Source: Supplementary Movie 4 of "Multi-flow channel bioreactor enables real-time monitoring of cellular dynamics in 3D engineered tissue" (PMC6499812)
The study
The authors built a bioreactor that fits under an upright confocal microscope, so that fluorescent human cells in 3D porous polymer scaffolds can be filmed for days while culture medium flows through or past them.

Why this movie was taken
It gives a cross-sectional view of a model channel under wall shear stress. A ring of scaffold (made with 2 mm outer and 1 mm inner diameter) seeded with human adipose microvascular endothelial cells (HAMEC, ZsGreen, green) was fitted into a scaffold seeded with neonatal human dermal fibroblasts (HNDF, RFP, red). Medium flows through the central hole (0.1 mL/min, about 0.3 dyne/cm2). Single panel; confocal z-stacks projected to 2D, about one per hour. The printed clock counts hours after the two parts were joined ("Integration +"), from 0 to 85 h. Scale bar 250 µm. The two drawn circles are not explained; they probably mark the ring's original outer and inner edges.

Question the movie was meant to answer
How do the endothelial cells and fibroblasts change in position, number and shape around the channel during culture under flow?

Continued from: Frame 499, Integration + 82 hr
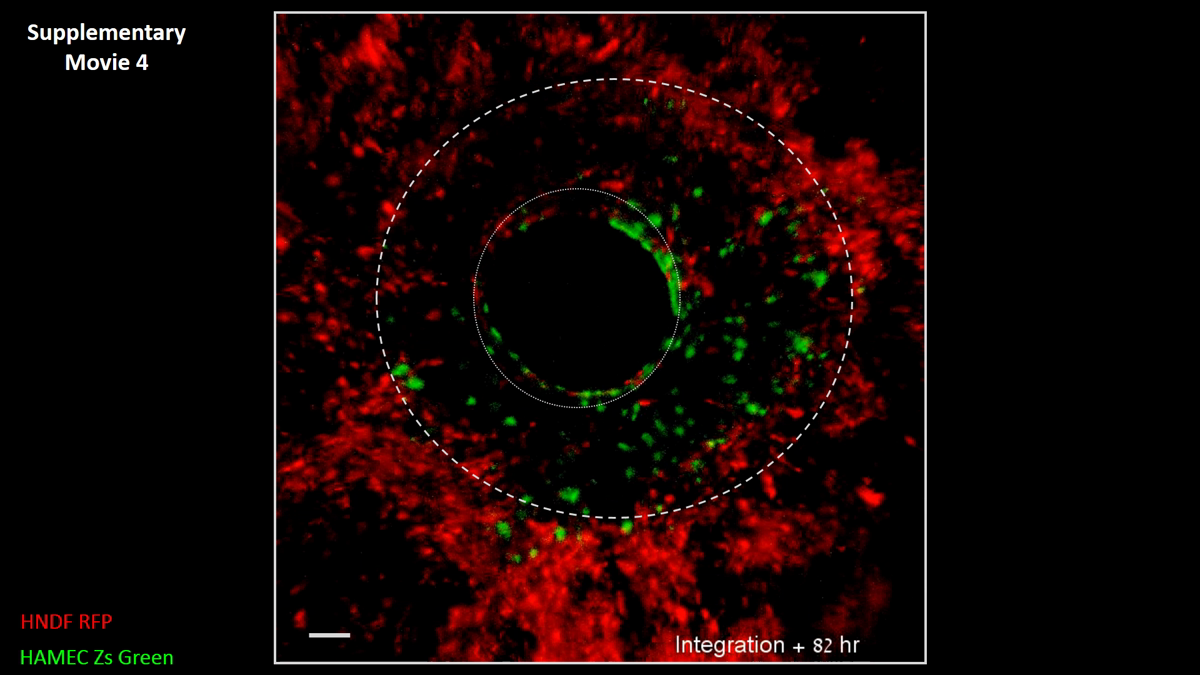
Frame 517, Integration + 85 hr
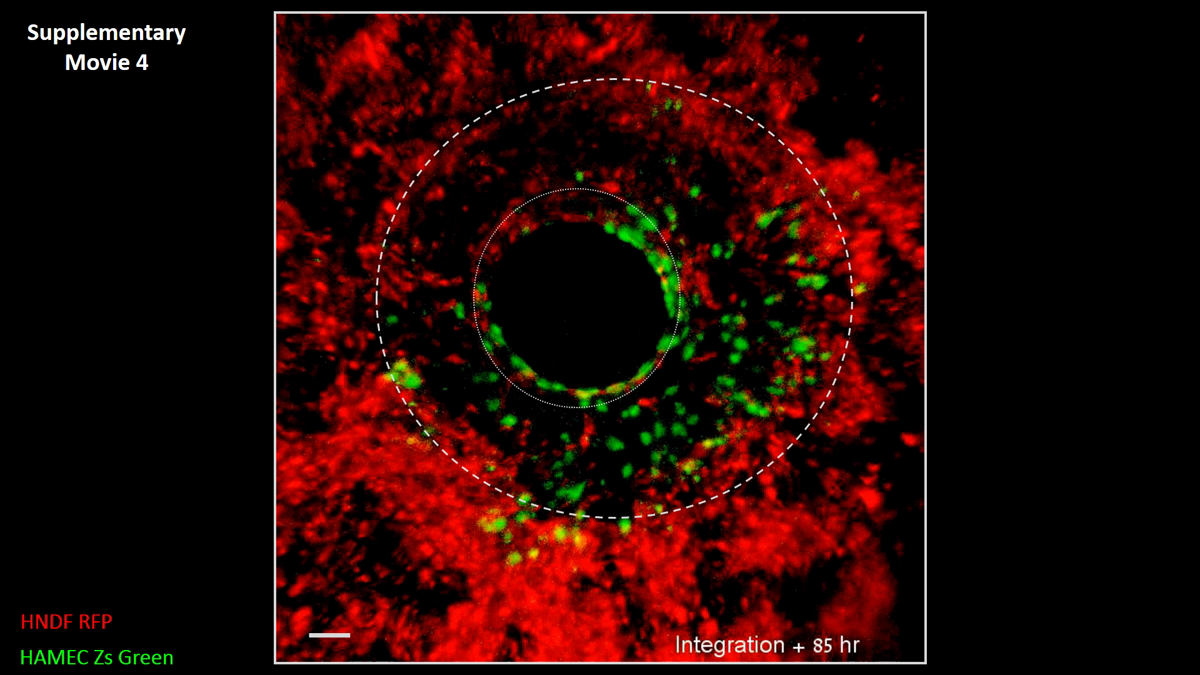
The HAMEC and HNDF end the movie as a mixed, nearly complete lining of the channel: cells of one type or the other mark almost the whole circumference, HAMEC about 70% of it. HAMEC along the lower left wall lengthen and meet end to end, turning the broken chain into an almost continuous curve with the bottom row, interspersed with HNDF. Some joining is visible by 83-84 hours, before the strongest brightening, so spreading probably contributes, but the final density owes much to better detection. HNDF dominate the upper left wall and HAMEC the upper right, where distinct cell bodies replace the smooth strip, so its flatness is uncertain. A barrier, and any causal role for shear, remain unshown.

The inward movement continues through the dimming and as signal returns, supporting real narrowing, perhaps by HNDF traction or bridging on new matrix. The inner face of the upper lining now lies about 200 µm inside the drawn edge, after an advance of roughly 10 µm per hour since 71 hours.

A radially elongated HNDF stands out in the lower ring, consistent with continuing invasion. The sudden confluence outside and the increased seam overlap are mostly optical, not three hours of proliferation or new contact.

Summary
The construct models a vessel wall. HAMEC can line the perfused channel, while HNDF form stroma that could supply matrix and growth factors and pull on the scaffold. At 0 h the populations are largely separate. HAMEC patches break into separate cells by about 11 h. Between 23 and 24 h the construct appears to be turned by about 15°, with near-total dimming at 24-25 h. Both populations return in the turned arrangement, but far fewer HAMEC are seen afterward, so loss, or a different sampled depth, remains possible. A few HNDF lie inside the upper edge by 27-29 h. By 39 h HNDF form dense masses around much of the ring, while HAMEC make a broken row on the right channel wall. HNDF entry is clearer from 44-50 h, and they reach the upper channel wall by 53-56 h. From 60 h an HNDF arc forms on the upper left wall and HAMEC tighten into a strip opposite. From about 70 h this upper lining moves into the lumen at roughly 10 µm per hour. HAMEC with interspersed HNDF close the lower left gap from 79 h, leaving a mixed, nearly complete lining at 85 h. Crawling, adhesion and traction probably drive this.

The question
The movie answers partly. Position is clearest: HNDF move from outside into the ring and onto the channel wall, while HAMEC go from patches to a row marking about a quarter of the lumen edge at 39 h and about 70% at 85 h. Number is uncertain. HNDF signal expands from under 10% to about 60% of the surrounding area, probably including proliferation, but brightness changes prevent counting. Distinct HAMEC rise from about 230 to over 300 in the first day, then never exceed about 200 after the turn. In shape, HAMEC look rounder after 24 h, but this appears at once with the turn and smoother images; HNDF become elongated in places and form dense masses. This movie has no control. In the paper's Movie 5, which starts two days after joining, the channel with flow roughly halves in width and gains a mixed lining by 138 h, while the bypass control stays wide with few HAMEC at its edge. That suggests flow matters, with one construct shown per condition.

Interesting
First, the lining ends about 200 µm inside the drawn lumen edge at the top, and moves there steadily while HNDF outside hold still. HNDF contraction or bridging on new matrix may narrow the channel, which at constant flow would raise shear. Dermal fibroblasts fill scaffold pores as tensioned chords elsewhere (PMC3764044). I am confident of the movement, less of its cause. Collagen staining and myosin inhibition would test it.

Second, HNDF line mainly the upper left wall, where HAMEC are scarce. Fibroblasts may claim wall that endothelium leaves empty; in Movie 5 they also border the HAMEC-poor side. The explanation is a guess. Varying HAMEC seeding by sector, with and without flow, would test it.

Third, many HAMEC visible at 23 h never reappear, even after signal recovers. They may have died, detached or lain outside the later depth. Movie 5 also shows HAMEC becoming sparser over days, with and without flow, which makes real loss plausible. Confidence is low to moderate. Single-cell tracking with viability and proliferation markers at fixed depth would distinguish these.

